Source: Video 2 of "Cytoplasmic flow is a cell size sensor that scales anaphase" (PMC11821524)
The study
The authors film the rapid cleavage divisions of living early zebrafish embryos and ask how chromosomes are separated in anaphase, and how the cytoplasm, microtubules and cell size are involved.

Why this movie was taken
Occasionally a cell in a cleavage-stage embryo has no DNA; the cause is unknown. Here such a cell is filmed beside a neighbour with DNA in the same embryo, which serves as internal control. The embryo is transgenic for mitochondria-targeted GFP and was injected at the one-cell stage with fluorescent alpha-tubulin (ATTO-565) and histone H1 (Alexa 488). Two panels show the same field: left, alpha-tubulin (microtubules); right, mitochondria and histone H1 (chromosomes) together in one channel, labelled 'mito-GFP, Histone 1 - GFP'. Signal appears dark on a light background. Labels mark the cell with DNA (left of each panel) and the cell without DNA (right). The clock is min:s, from 00:00 to 07:12, about 7 s per frame if evenly spaced. No scale bar is visible; the exact cell stage is not stated.

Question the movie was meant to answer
How do microtubules behave during division in a cell without DNA, compared with its neighbour with DNA?

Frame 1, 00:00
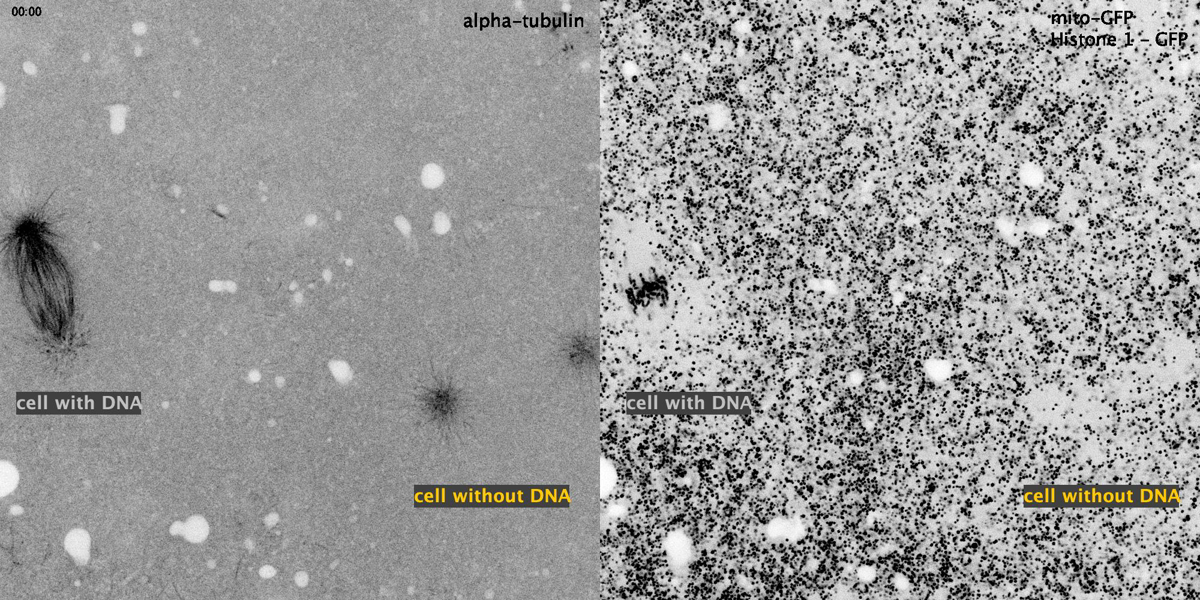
Each of these blastomeres is a very large cell running fast divisions on maternal supplies. A cytoplasmic Cdk1 oscillator times the cycle, and centrosomes nucleate the microtubules. Normally chromatin and kinetochores help build the spindle between two centrosomes. At anaphase the chromatids separate, and as Cdk1 activity falls the asters grow large, spacing the daughter nuclei and positioning the cleavage furrow. The cell without DNA tests which of these steps need chromosomes and which the centrosomes and cytoplasm can perform alone, while its neighbour supplies the normal timing.

The cell with DNA is in metaphase or at the very start of anaphase: curved microtubule bundles join two focused poles, and histone H1 marks condensed chromosomes midway between them, arms projecting along the spindle axis, not yet two clearly separate masses. The cell without DNA has two small, separate asters, with no visible microtubule bundles joining them and no chromosome mass. It has therefore acquired two centrosomes, presumably inherited and duplicated without a nucleus. Their short microtubules suggest a mitotic state, probably similar to the neighbour's. Mitochondria fill the cytoplasm as dots but are sparse around the spindle and the asters, so this exclusion does not require chromosomes. Pale round bodies lacking both signals are probably yolk granules.

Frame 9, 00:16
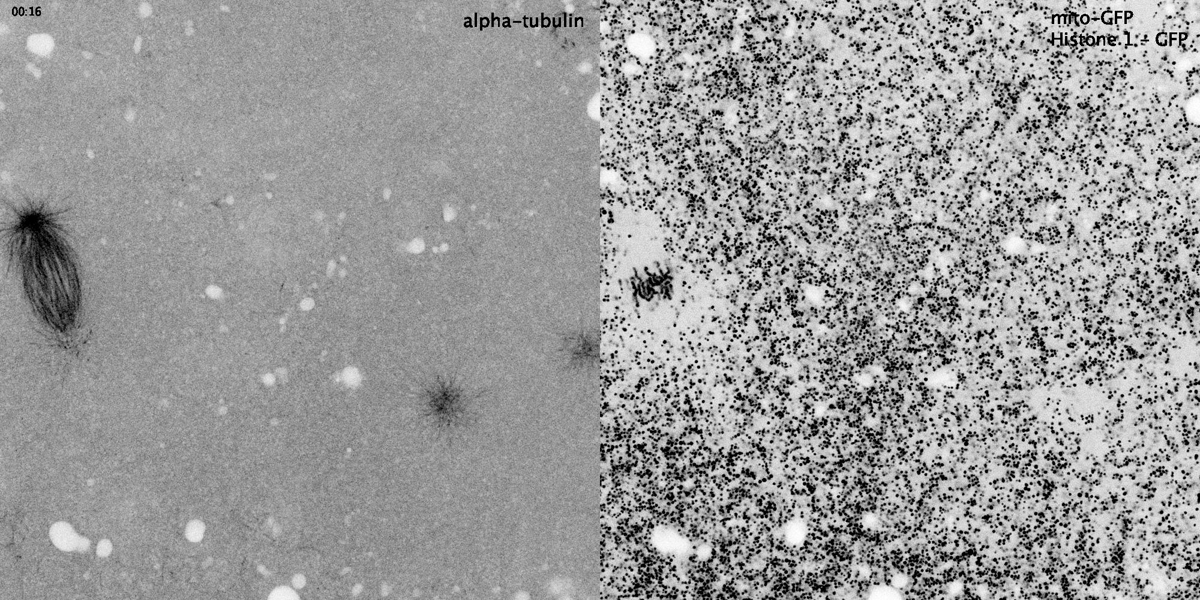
Both cells remain in a mitotic state, with no visible change in phase over these 16 seconds. In the cell with DNA, the spindle keeps about the same pole-to-pole length. Its chromosomes still form a single group midway between the poles; individual arms are easier to make out, but a small change of focus could explain that, so it is not evidence that the chromatids have parted. This holding pattern fits metaphase, when spindle microtubules turn over while sister chromatids are still joined, or the moment just before cohesin is cut.

The two asters without DNA also stay small and apart, neither growing nor building bundles between them. In other embryos, high Cdk1 activity keeps astral microtubules short and dynamic, so both cells are probably still at that stage. The asters' persistence shows that centrosomes can maintain microtubule arrays without chromatin nearby, while the missing bundles are consistent with chromosomes normally helping to build the spindle.

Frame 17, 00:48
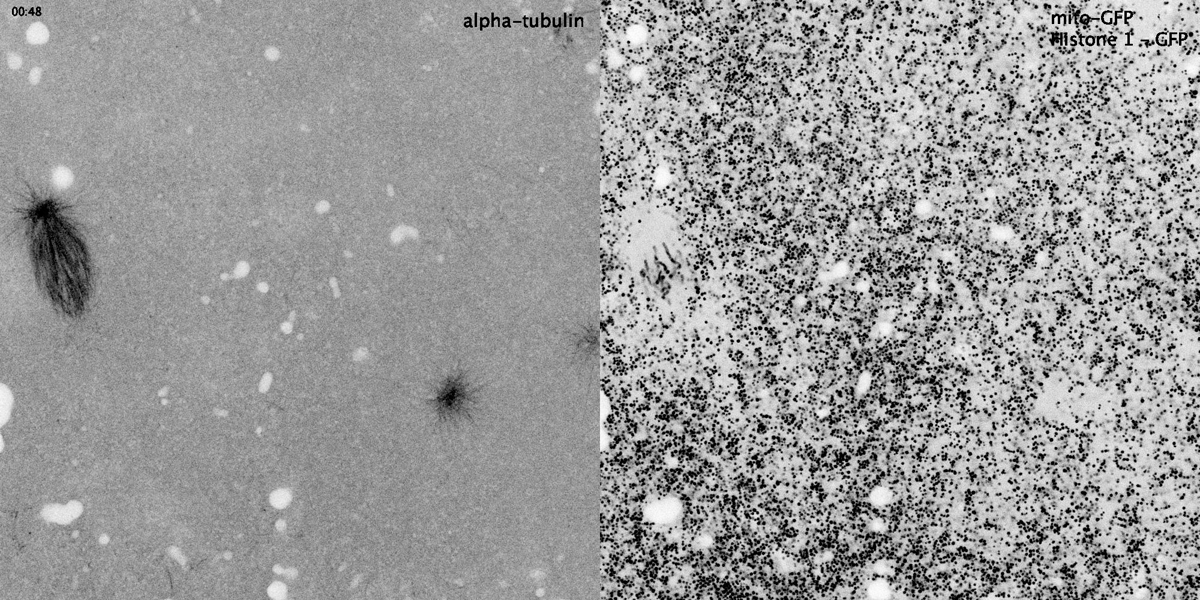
The cell with DNA may be entering anaphase. Its histone H1-marked chromosomes loosen progressively from a compact group into longer, sparser arms spread along the spindle axis, still midway between the poles and not yet in two masses. Cohesin cleavage would let kinetochore fibres pull sister centromeres apart with their arms trailing. However, the spindle is also shifting through the focal plane: its far pole has faded while the near pole stays sharp, so a different slice through the chromosomes could give part of this look. The microtubule bundles remain dense and the asters short, so there is no sign yet of the aster expansion that follows falling Cdk1 activity.

In the cell without DNA, the better-seen aster gains a denser, sharper centre but barely extends its reach. Its centrosome may be nucleating more microtubules, or coming into focus, as the partner aster dims. The two still build no visible bundles between them.

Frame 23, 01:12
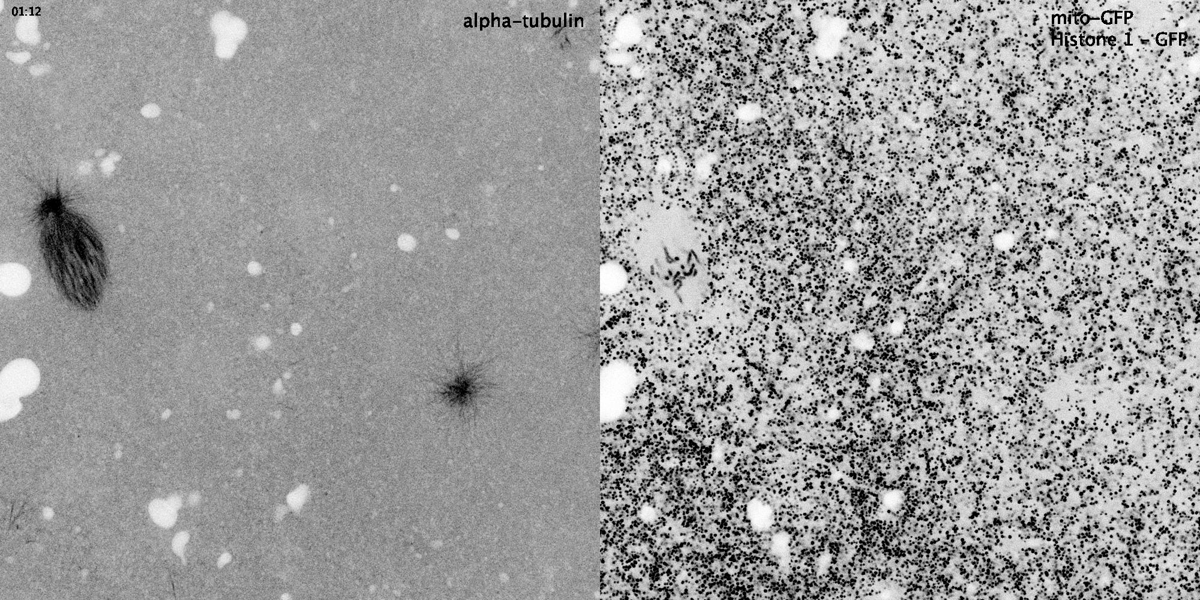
The cell with DNA is still holding its chromosomes together, which weakens my earlier suggestion that anaphase was starting. Twenty-four seconds later, the histone H1-marked arms still form one group in the middle of the spindle, with arms pointing toward both poles. The arms bend and shift, but no gap opens between two sets, and the spindle has not lengthened. The looser look was probably late metaphase chromosomes seen in a different slice, although the very first parting of sister chromatids cannot be excluded. Dense bundles still fill the spindle, and mitochondria remain excluded from it.

In the cell without DNA, the better-seen aster sends out slightly longer, more distinct microtubules by the end of the interval. This could be an early easing of the mitotic limit on microtubule length, but the change is small and focus could contribute. Its spacing from the dim partner hardly changes, and both drift the same way as the neighbour's spindle, so cytoplasmic flow or embryo movement probably carries them rather than active aster separation.

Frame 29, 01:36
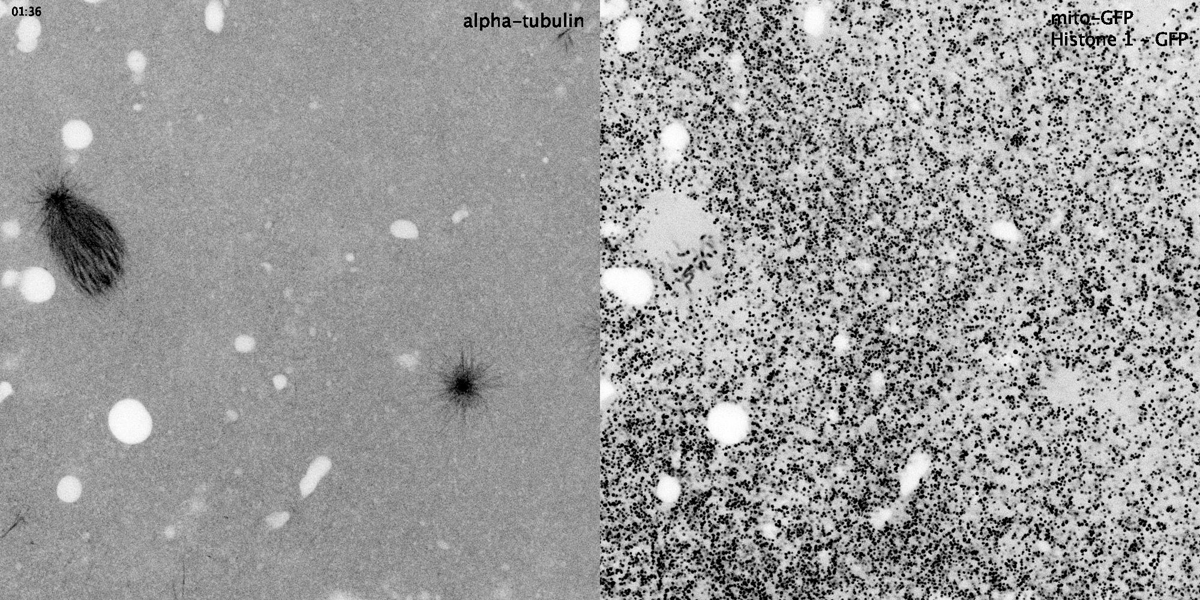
The cell with DNA still has not visibly separated its chromosomes. The histone H1-marked arms shift and bend but remain one loose group, with no gap opening between two sets, so it is probably still in metaphase or at the threshold of anaphase. The spindle section widens gradually and now ends bluntly just beyond the chromosomes, with no focused far pole. Probably the spindle is tilted, so this plane shows the near half-spindle and only part of the other. The broadening therefore cannot be read as spindle remodelling, and apparent pole-to-pole length is no longer a reliable test for anaphase elongation.

In the cell without DNA, the clearer aster becomes more evenly radial, with a compact centre and fine, straight microtubules reaching slightly farther. This modestly supports the earlier suggestion of a loosening limit on microtubule growth, although focus could contribute. Its centrosome is organizing this array without chromatin, but there is no large aster expansion yet and still no visible bundle toward the faint partner.

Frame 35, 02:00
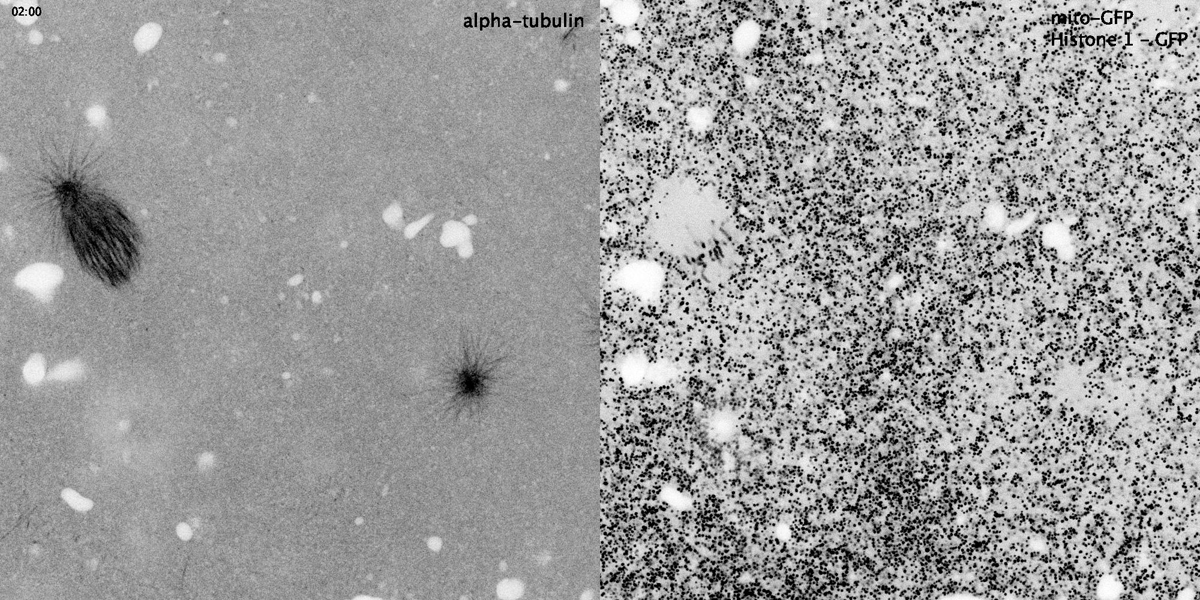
Both cells are probably beginning to leave the state that keeps astral microtubules short. In the cell with DNA, the near spindle pole now sends a fan of distinctly longer microtubules away from the spindle. They lengthen gradually, while the bundles toward the chromosomes stay dense and that half-spindle keeps about the same length. The aster without DNA also reaches somewhat farther, with sparser, more separate microtubules around its compact centre. Similar growth in both cells over the same interval makes focus alone a less likely explanation, and suggests that a cytoplasmic signal, probably falling Cdk1 activity, is acting on centrosomal microtubules with or without chromosomes.

The histone H1-marked chromosomes become more orderly, their rods lying nearly parallel to the spindle axis in one band. This fits tension from kinetochore fibres at late metaphase or the threshold of anaphase, but no gap between two sets is visible. The DNA-free aster still builds no visible bundle toward its faint partner.

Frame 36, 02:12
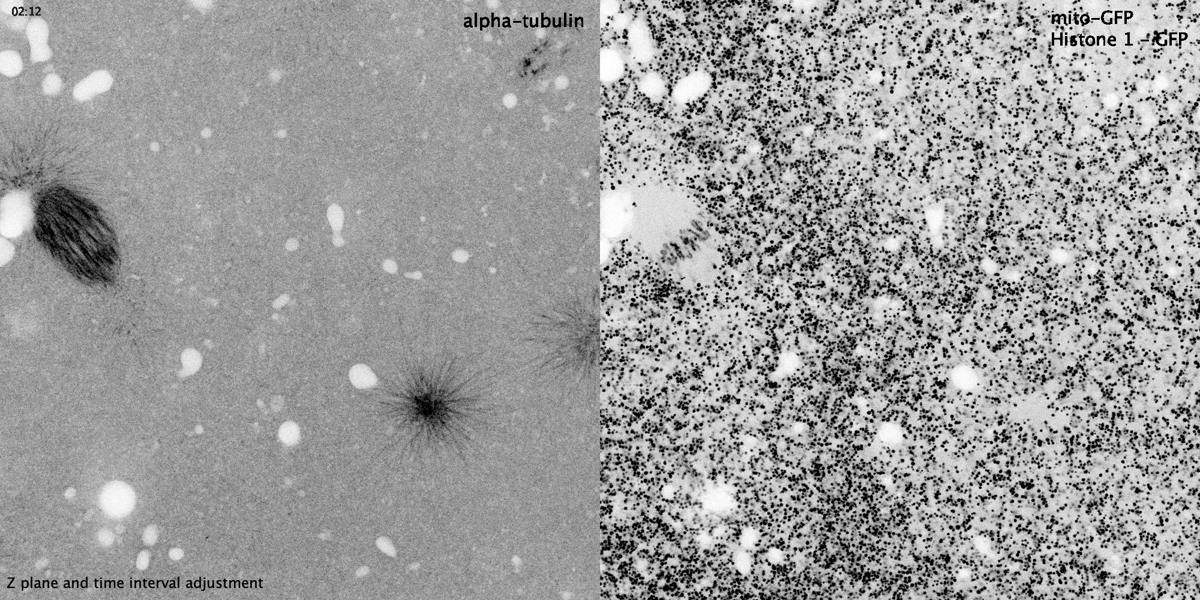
Both cells appear to be further into the switch toward long astral microtubules. However, the movie flags a change of focal plane and time interval here, so part of the jump in aster size may be optical and no growth rate can be taken from it. In the cell with DNA, microtubules fan out beyond the near pole, and faint ones now appear past the far pole, while the spindle body stays compact. In the cell without DNA, the clearer aster has longer, radial microtubules, and its partner now shows a well-formed array too. Long microtubules at both DNA-free centrosomes support a shared cytoplasmic cue, probably falling Cdk1 activity, needing no chromatin. No bundled spindle joins them.

The histone H1-marked chromosomes lie side by side in a straighter band across the spindle, with arms along its axis. Some look double, perhaps sister chromatids about to part, but no gap separates two sets. Aster growth therefore seems to begin before visible chromosome separation.

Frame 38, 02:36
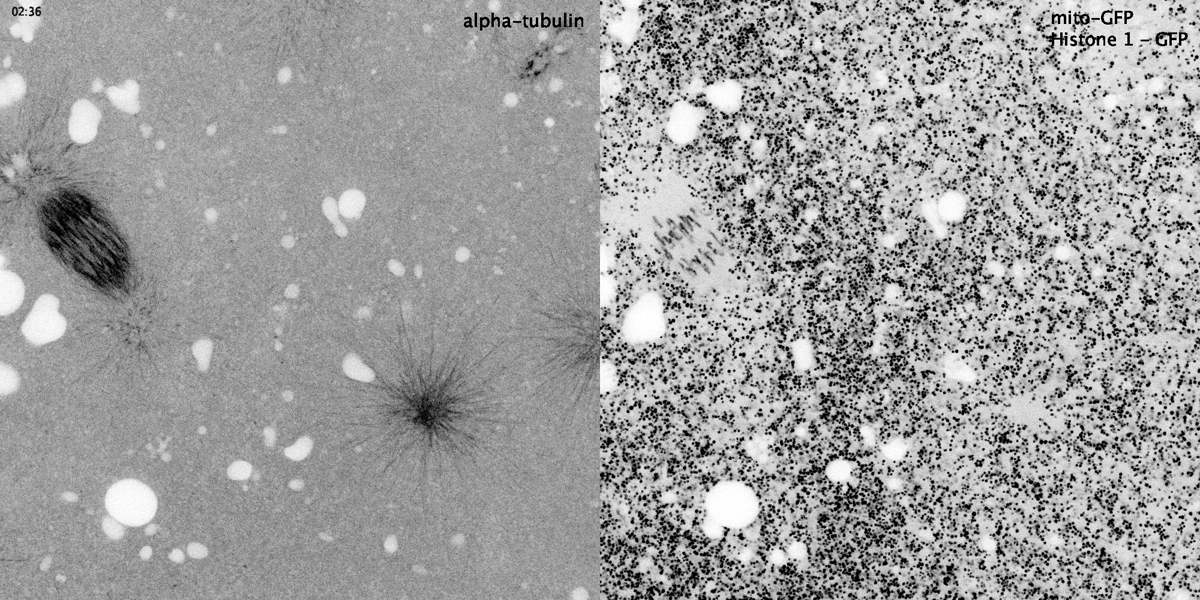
The cell with DNA is now in anaphase: its single band of histone H1-marked chromosomes first broadens, then splits into two rows with a gap midway along the spindle. Cohesin has evidently been cleaved, letting sister chromatids part with their arms still lying along the spindle axis. The bundled spindle body lengthens only slightly, so this early separation probably relies mainly on chromatids moving toward the poles. Both poles send out longer microtubules, and the far aster is clearer, though focus may help reveal it.

Over the same 24 seconds, the clearer DNA-free aster extends its microtubules markedly and steadily, and its partner at the edge of view also grows. Because this continues after the plane adjustment, real growth is now the better explanation. The match in timing with the neighbour's anaphase strengthens the case for a shared cytoplasmic clock, probably falling Cdk1 activity, that releases aster growth without chromosomes. Still no bundled spindle links the DNA-free asters, even as their microtubules begin reaching into the space between them.

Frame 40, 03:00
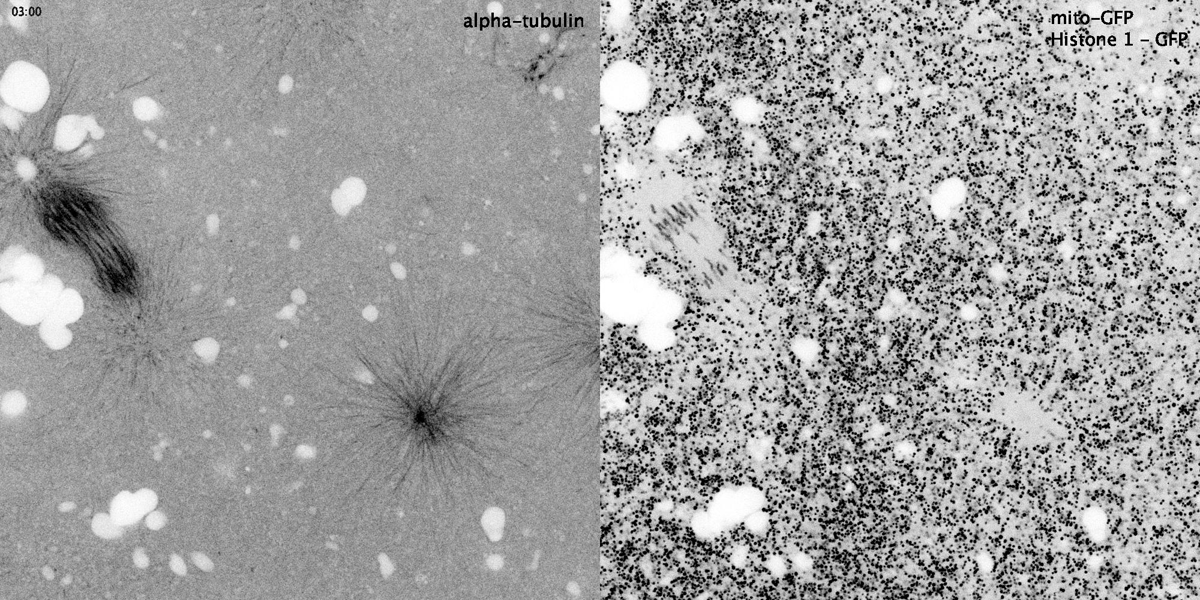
The cell with DNA is pulling its sister chromatids apart while its asters keep expanding. The two histone H1-marked rows move steadily away from each other, with a few arms trailing into the clear gap between them. The aster centres, which lie beyond the blunt ends of the bundled spindle, also move apart by roughly a tenth. Pole separation therefore probably adds to chromatid movement toward the poles, although a tilted spindle in one plane does not allow their shares to be measured. The spindle narrows through its middle. Mitochondria stay out of the gap, so the midzone remains a microtubule-rich compartment. The far half contains fewer chromatids, most likely because the tilted spindle is only partly in this plane.

The far aster spreads widely into the cytoplasm, and the DNA-free asters lengthen over the same period. The clearer DNA-free centrosome also gains a larger mitochondria-poor zone, probably because its dense microtubule core excludes organelles. Aster expansion therefore continues without chromatids or a spindle, consistent with control by the cytoplasmic cycle. The two DNA-free asters' outer microtubules now approach one another, but no bundled spindle forms between them.

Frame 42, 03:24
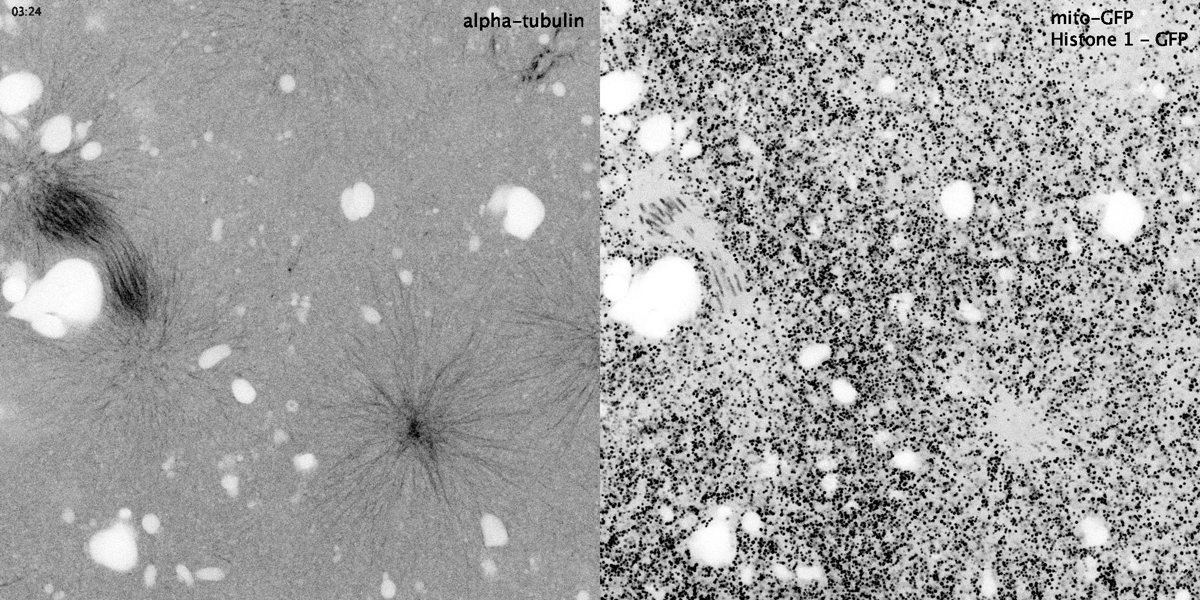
The cell with DNA is moving its chromatids farther apart, mostly by bringing them closer to the poles. The two histone H1-marked rows separate by about half as much again, leaving only an occasional arm between them, while the aster centres move little farther apart. The bundled spindle becomes longer, more curved and thinner in the middle, but this brings its ends nearer the aster centres and does not by itself show pole separation. Changing tilt could alter these distances. More chromatids now appear in the far row, supporting the earlier view that it was only partly in the plane.

The better-seen DNA-free aster extends longer, more widely spaced microtubules, some curved, while its dense core becomes less intense. Microtubules there are probably growing outward beyond a mitotic-style compact array. The mitochondria-poor zone persists around the core, becoming rounder and slightly wider. The two DNA-free asters are also moving apart: the partner's centre lies just outside the view, but its converging microtubules place it about a sixth farther away than at 02:12. Aster separation, like aster growth, thus proceeds during the neighbour's anaphase with neither chromosomes nor a bundled spindle. Dynein pulling in the cytoplasm, known to move asters off the midplane in frog and zebrafish zygotes (PMC7759381), is a likely cause but is not reported here.

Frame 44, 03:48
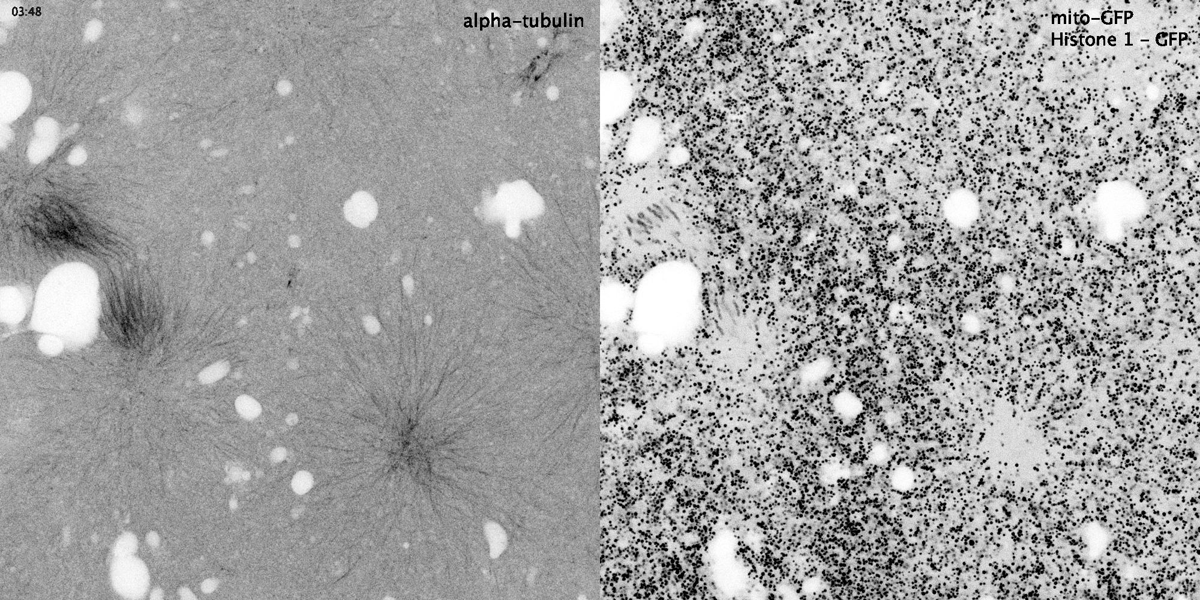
The cell with DNA continues anaphase, and its bundled spindle now reads as two half-spindles, each capped by a large aster. The two histone H1-marked rows move farther apart, each staying with its own half, while the bundles between them thin until the middle is almost bare. Midzone microtubules may be disassembling or being outpaced by separation, but the curved, tilted spindle may also be leaving this plane there. The aster centres move apart by nearly as much as the chromatid rows do, so anaphase B-like pole separation probably carries much of the movement now. Mitochondria also clear from around the far pole, the one nearer the DNA-free cell, as its aster fills in.

The better-seen DNA-free aster now has more numerous microtubules spreading outward from a paler, broader centre. Its compact mitotic core is probably giving way to an interphase-like aster, with shorter central microtubules lost or released as others grow. The mitochondria-poor zone widens there even as the core fades, so exclusion does not depend simply on core tubulin density. The DNA-free asters continue to draw apart. Aster remodelling and separation thus still run alongside the neighbour's anaphase, without chromatin or a visible bundled spindle.

